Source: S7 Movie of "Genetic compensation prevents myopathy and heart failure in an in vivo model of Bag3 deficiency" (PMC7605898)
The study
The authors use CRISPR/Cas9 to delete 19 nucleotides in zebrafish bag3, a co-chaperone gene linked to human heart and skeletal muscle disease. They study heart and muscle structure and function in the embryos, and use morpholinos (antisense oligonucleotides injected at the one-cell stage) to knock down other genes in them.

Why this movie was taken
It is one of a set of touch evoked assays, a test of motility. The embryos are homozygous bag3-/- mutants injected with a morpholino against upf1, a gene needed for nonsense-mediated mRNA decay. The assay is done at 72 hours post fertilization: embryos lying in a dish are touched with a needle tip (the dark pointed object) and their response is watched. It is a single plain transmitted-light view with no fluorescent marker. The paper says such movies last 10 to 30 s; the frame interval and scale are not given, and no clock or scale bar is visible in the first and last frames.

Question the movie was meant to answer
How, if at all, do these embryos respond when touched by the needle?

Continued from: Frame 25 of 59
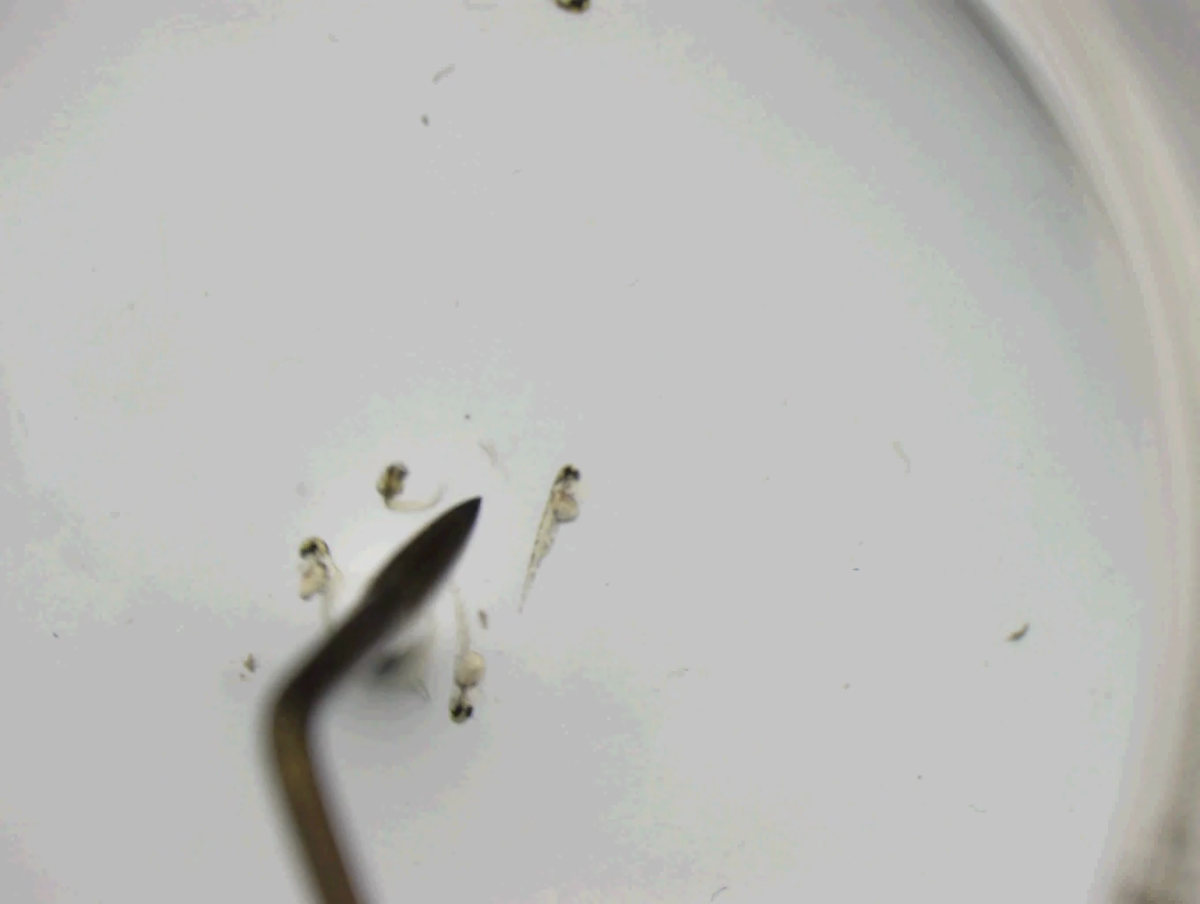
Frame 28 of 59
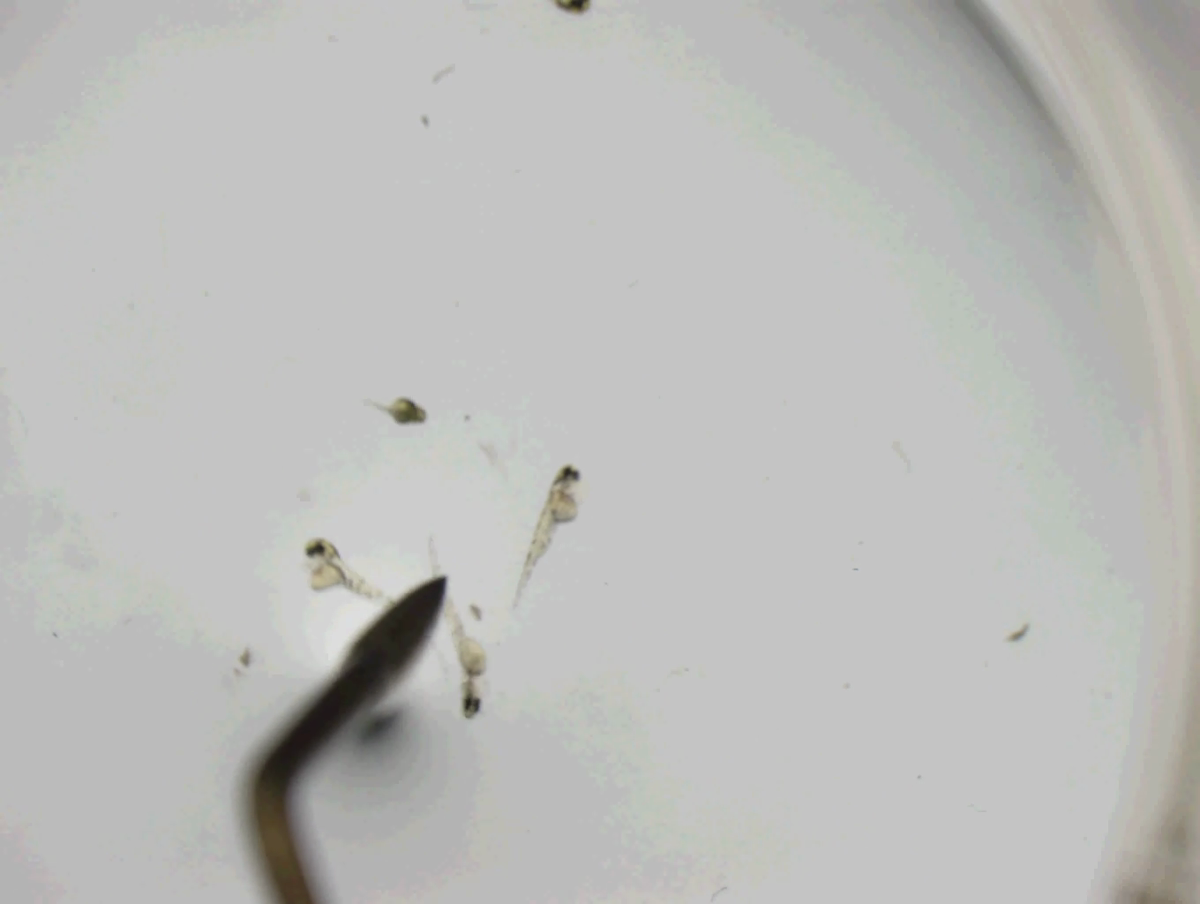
The embryo that curled at frame 25 now completes a short escape, so that curl was an active bend. By frame 26 the hook has largely opened, and the fish has turned so far that its tail lies on the other side of its head. Its head leads away from the needle, blurred by speed, while the needle hardly moves. Pushing or refraction cannot easily explain this. Touch sensing, motor drive and fast muscle therefore all work to some degree in this fish. The slight curve left at frame 26 is on the same side as the hook, so a return stroke by the opposite muscle probably occurred but is not itself recorded.

The swim soon fails, however. The fish ends roughly half a body length from its start, and between frames 27 and 28 it only turns, with its body foreshortened, probably because it is tilted or still curled. Wild-type larvae usually swim several body lengths, so weak muscle is plausible, though poor balance or motor drive could also cut the swim short.

The straight-bodied embryo stays put. The neighbour's tail swings as the needle withdraws, probably through drag or refraction.

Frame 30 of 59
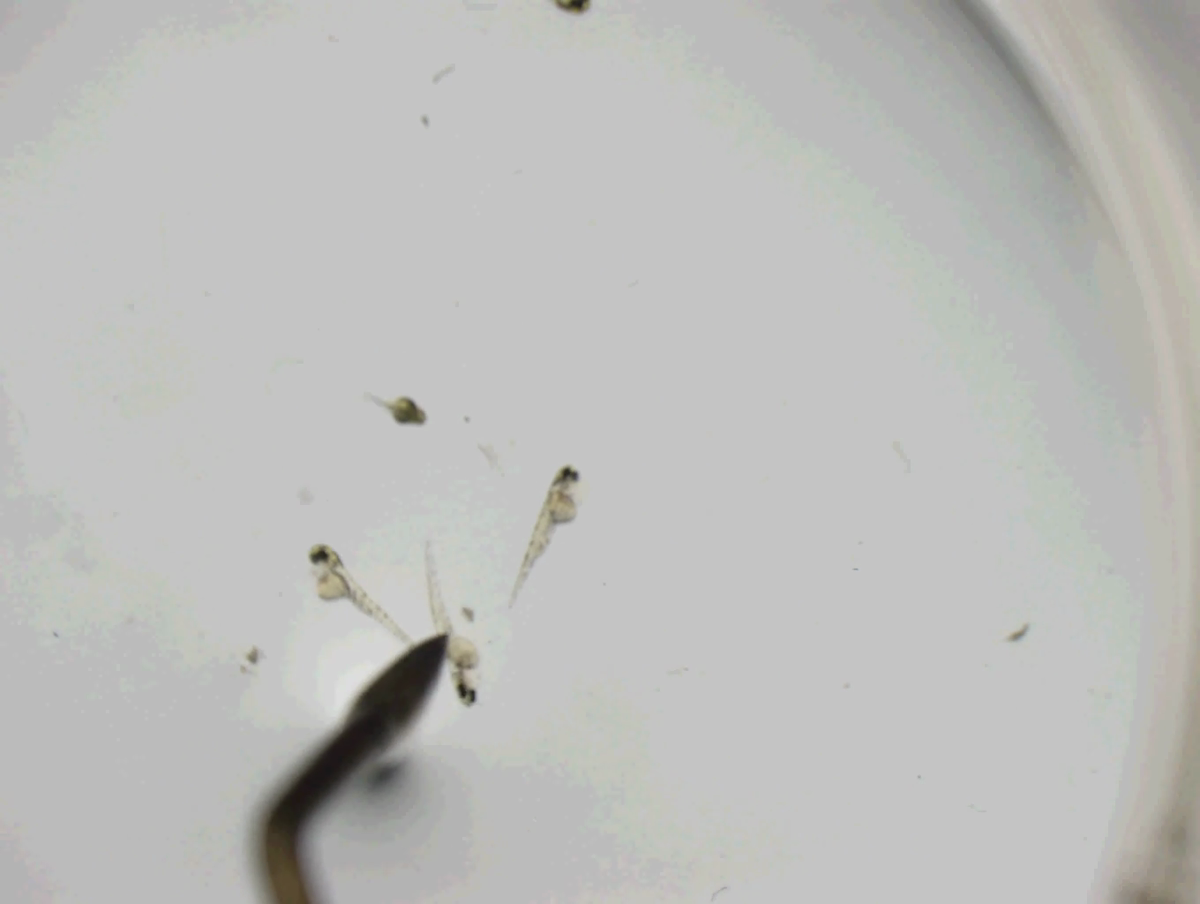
The needle now tests a different fish, and that fish does not escape. The tip slides along its trunk to just behind the yolk, where contact looks likely but overlap alone cannot prove it. Its head and yolk shift only slightly and its tail stays extended, with no C-bend. Touch there should excite sensory neurons in the trunk skin, so the stillness hints at weak muscle, poor sensing or weak motor drive. Since the tip arrives only in this last frame, however, a response may not yet have been recorded.

The fish with the foreshortened body, most likely the one that escaped earlier, neither resumes swimming nor changes pose. Its escape therefore seems to have ended after one short burst, although muscle fatigue cannot be told from a circuit that simply stopped driving it.

The fish whose tail reaches the shaft shifts slightly, but loose particles near it shift too, so water flow or refraction explains this better than contraction. The fourth fish stays essentially still.

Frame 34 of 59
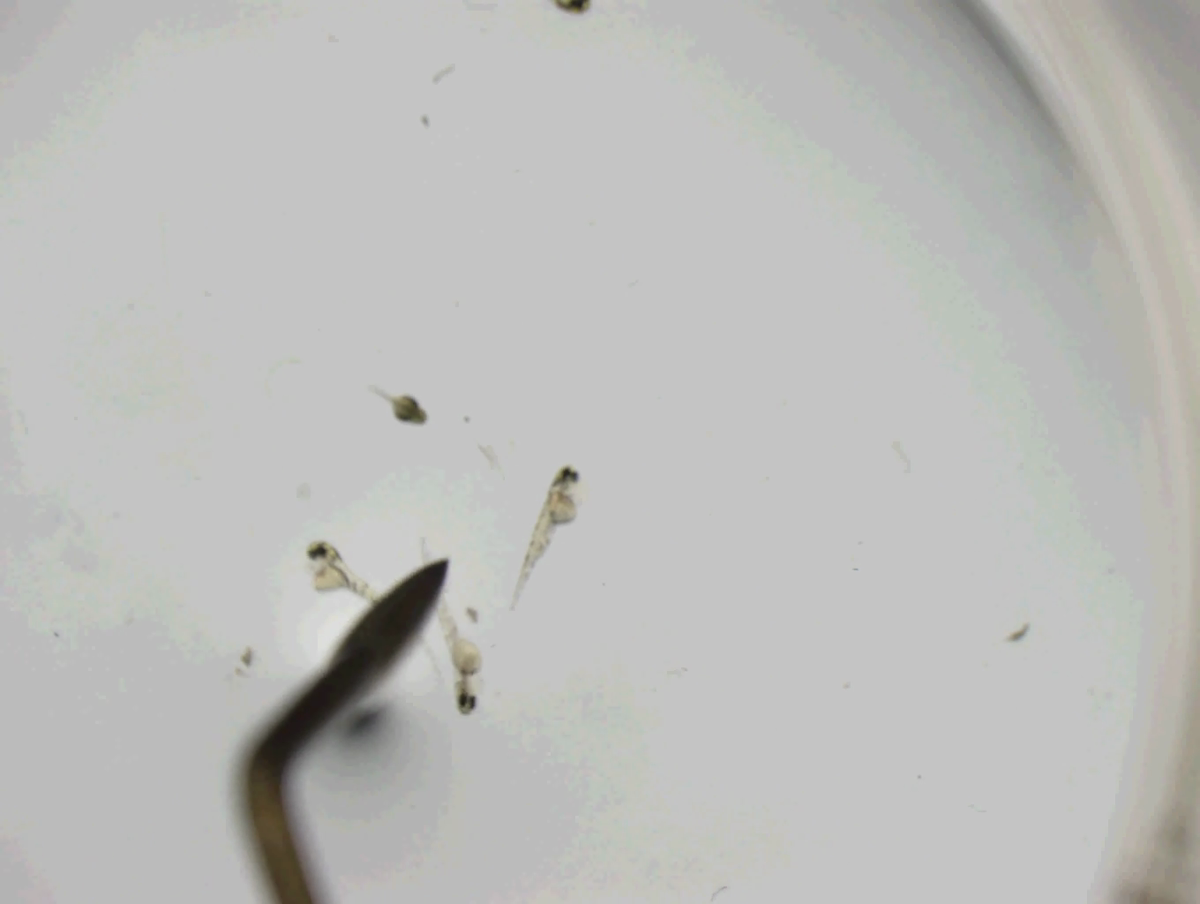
The fish touched behind the yolk still does not escape, which answers the contact left open at frame 30. As the needle draws back, its whole body comes into view almost straight, with no C-bend and its head nearly where it was. The tip then returns across its tail, and again no swim follows. Its head and yolk only shift slightly along the body axis and the yolk lines up more centrally between trunk and head, so it was probably nudged and rolled a little. Four frames would last roughly 0.7 to 2 s if the movie runs 10 to 30 s, far longer than a wild-type escape needs to begin, although a brief twitch between frames could be missed.

The neighbour lying under the shaft also keeps its head and yolk almost still, with its tail extending past the needle. The fish that probably escaped earlier does not swim again. Responses in this group are therefore uneven, which fits weak muscle but equally a poorly triggered or driven circuit.

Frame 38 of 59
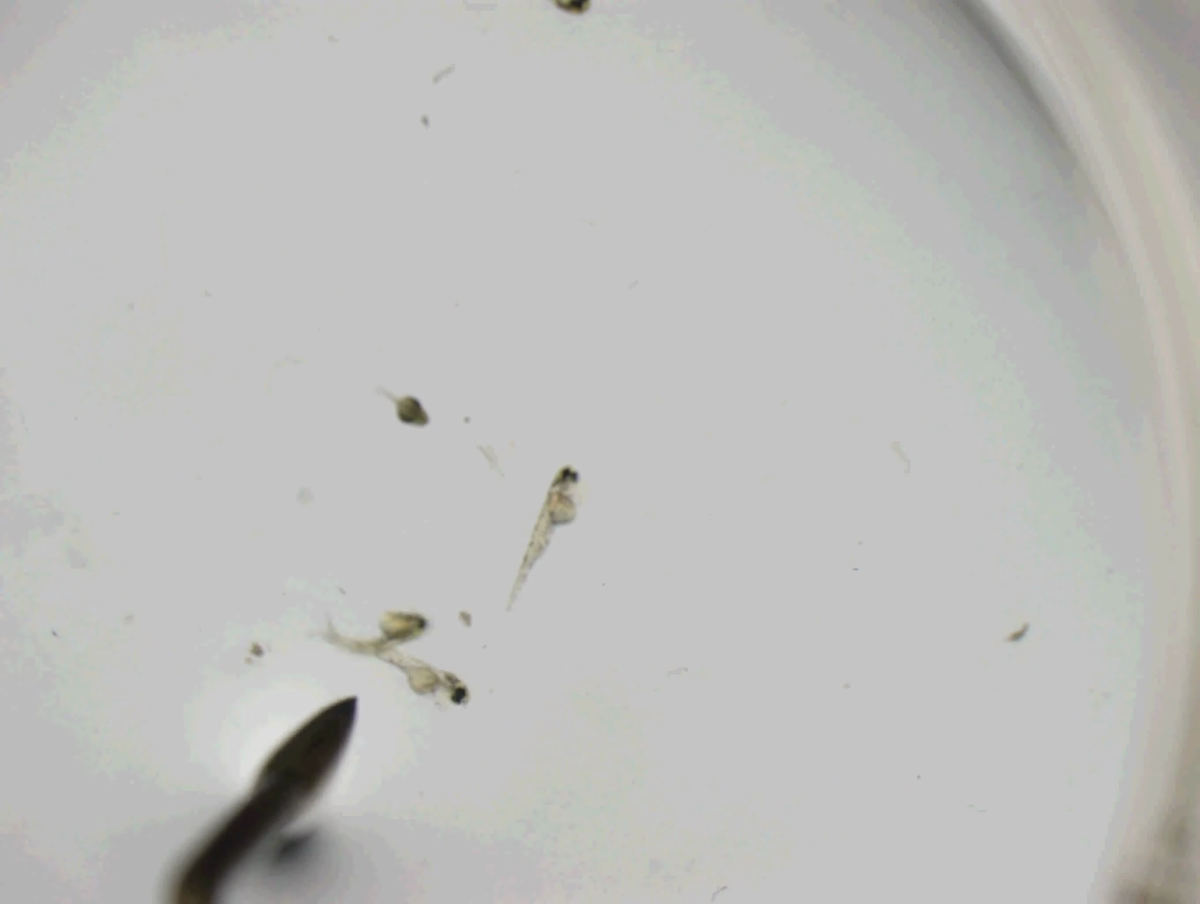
The fish that had lain with its tail under the shaft now makes an abrupt active turn, the second clear response in this group. First its tail and its neighbour's are swept along as the needle draws back. Its head barely moves until frame 37, when its trunk curves slightly, probably still from the pull. By frame 38 its head has swung most of the way round and travelled somewhat less than a body length, while the needle retreats the other way. Drag would leave the head trailing, so strong one-sided trunk contraction probably drove the turn, as in a touch-evoked escape start. This fish can therefore sense the touch and recruit at least some fast muscle; whether it can sustain swimming is not yet visible.

The neighbour pivots from frame 35 to 37, its tail following the needle and its head swinging out, then stays put, so passive rotation is more likely. The fish that escaped earlier remains in place.

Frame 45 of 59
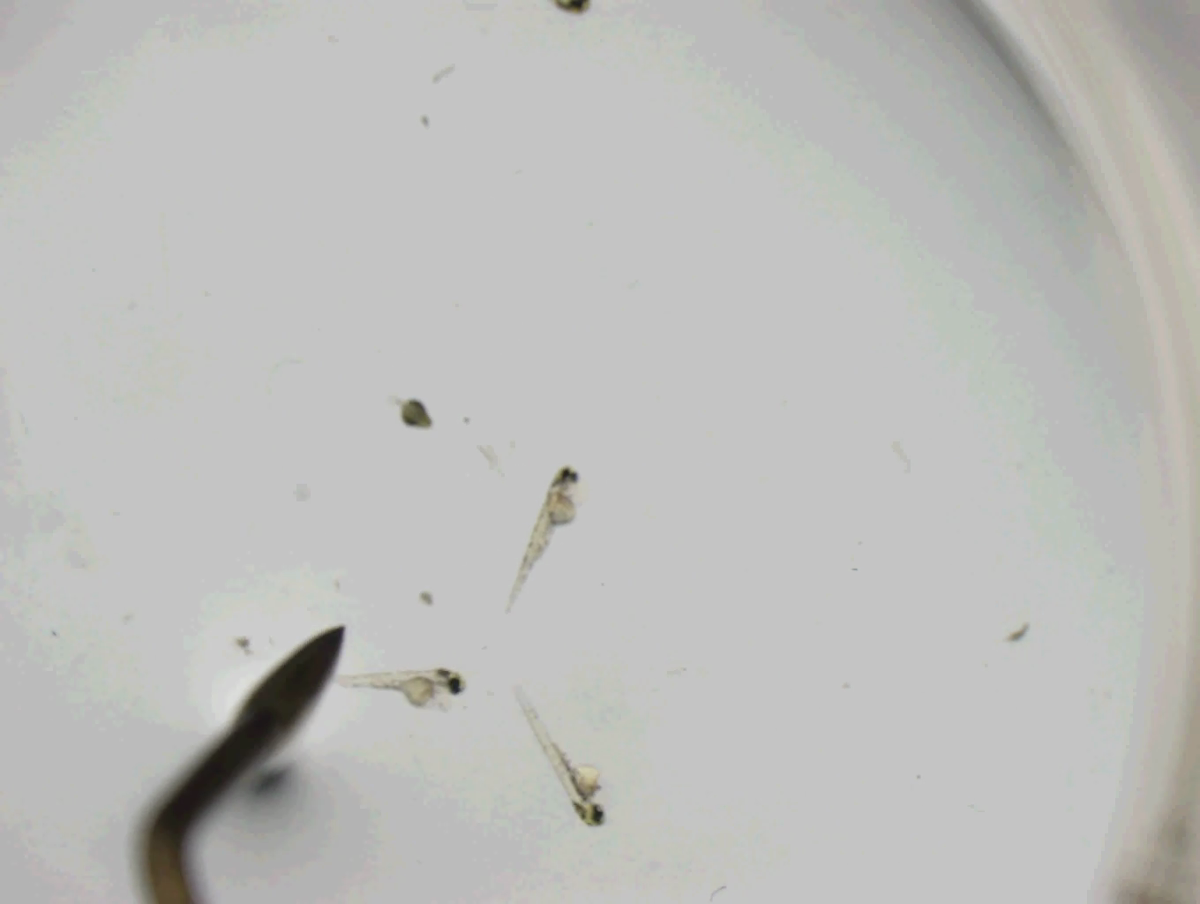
The fish that turned at frame 38 follows through with a true escape swim, which shows that at least one embryo can chain several muscle contractions after a touch. It leaves its neighbour at frame 39, bends again as its heading changes at frame 40, straightens by frame 41 and comes to rest by frame 43, about 1.8 body lengths from its place at frame 38 and 2.5 from where it lay before the turn. The needle stays behind at the neighbour, so it cannot have pushed the fish that far. Viscous drag stops gliding larvae quickly, so travel over several frames probably needed repeated tail strokes, with spinal circuits driving the two sides in turn. Wild-type larvae often go farther, so reduced force or endurance remains possible.

The neighbour makes no escape although the needle tip repeatedly overlaps its tail. Its head and yolk hold nearly still and its trunk stays almost straight. The other two fish also stay put. Responsiveness therefore differs between these embryos, or contact was unequal.

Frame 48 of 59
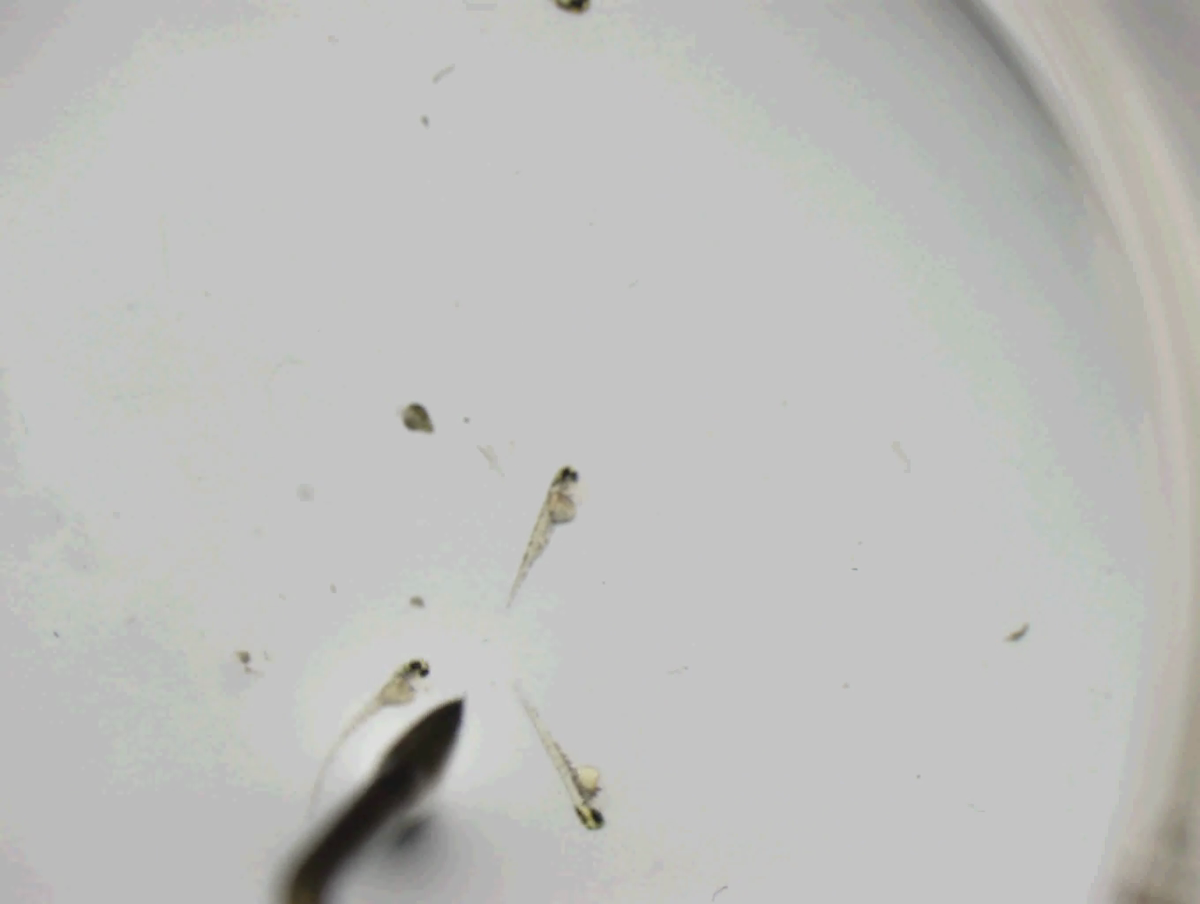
The touched fish still makes no escape, despite the needle lying at its tail tip through frames 45 and 46. Its body turns only when the needle withdraws by frame 47: the tail swings after the retreating tip, the head shifts back and the trunk stays straight, so the fish pivots roughly about its yolk. Drag from the needle and the water around it explains this best. Both eyes now show, so the body also rolled. A weak contraction could have added to the turn, but no swim carries the fish away.

At frame 48 its trunk and tail seem to bend in a long arc beside the returned needle. The tail looks pale and stretched, and the head barely moves, so refraction at the curved water surface is more likely than a C-bend.

The other three fish stay in place, but the foreshortened one is slowly changing its tilt: the faint tail end that projected from it fades from view by frame 48. Repeated failure in the touched fish fits weak fast muscle, but poor touch sensing or motor drive would look the same.

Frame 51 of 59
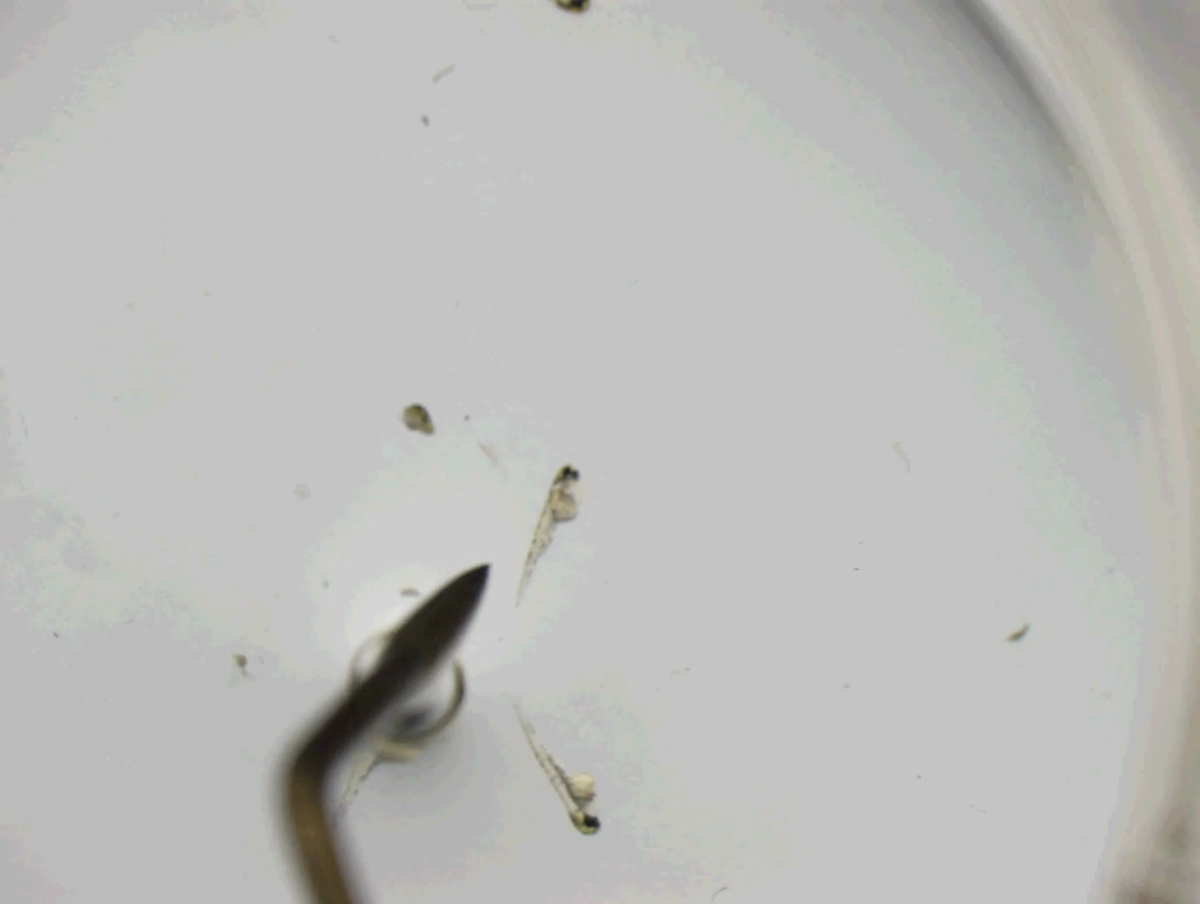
The fish touched earlier still makes no escape, and by frame 49 its trunk and tail are almost straight again as the needle shifts away. Its long arc at frame 48 was therefore an image bent by the water surface, as suspected, rather than a C-bend. Its head and yolk shift only slightly through frame 50, probably through water drag. At frame 51 the shaft crosses the fish again and pale arcs surround the needle, as they did around the earlier fish. The visible part of its tail remains near its previous place, so refraction is more likely than coiling, although a contraction hidden beneath the shaft cannot be excluded.

The fish whose tail lies just beyond the shaft seems to hook its tail at frame 50, then looks straight at frame 51 with its head unmoved, which also fits refraction or drag. The third fish stays put. None of this newly tests muscle strength, because contact is uncertain.

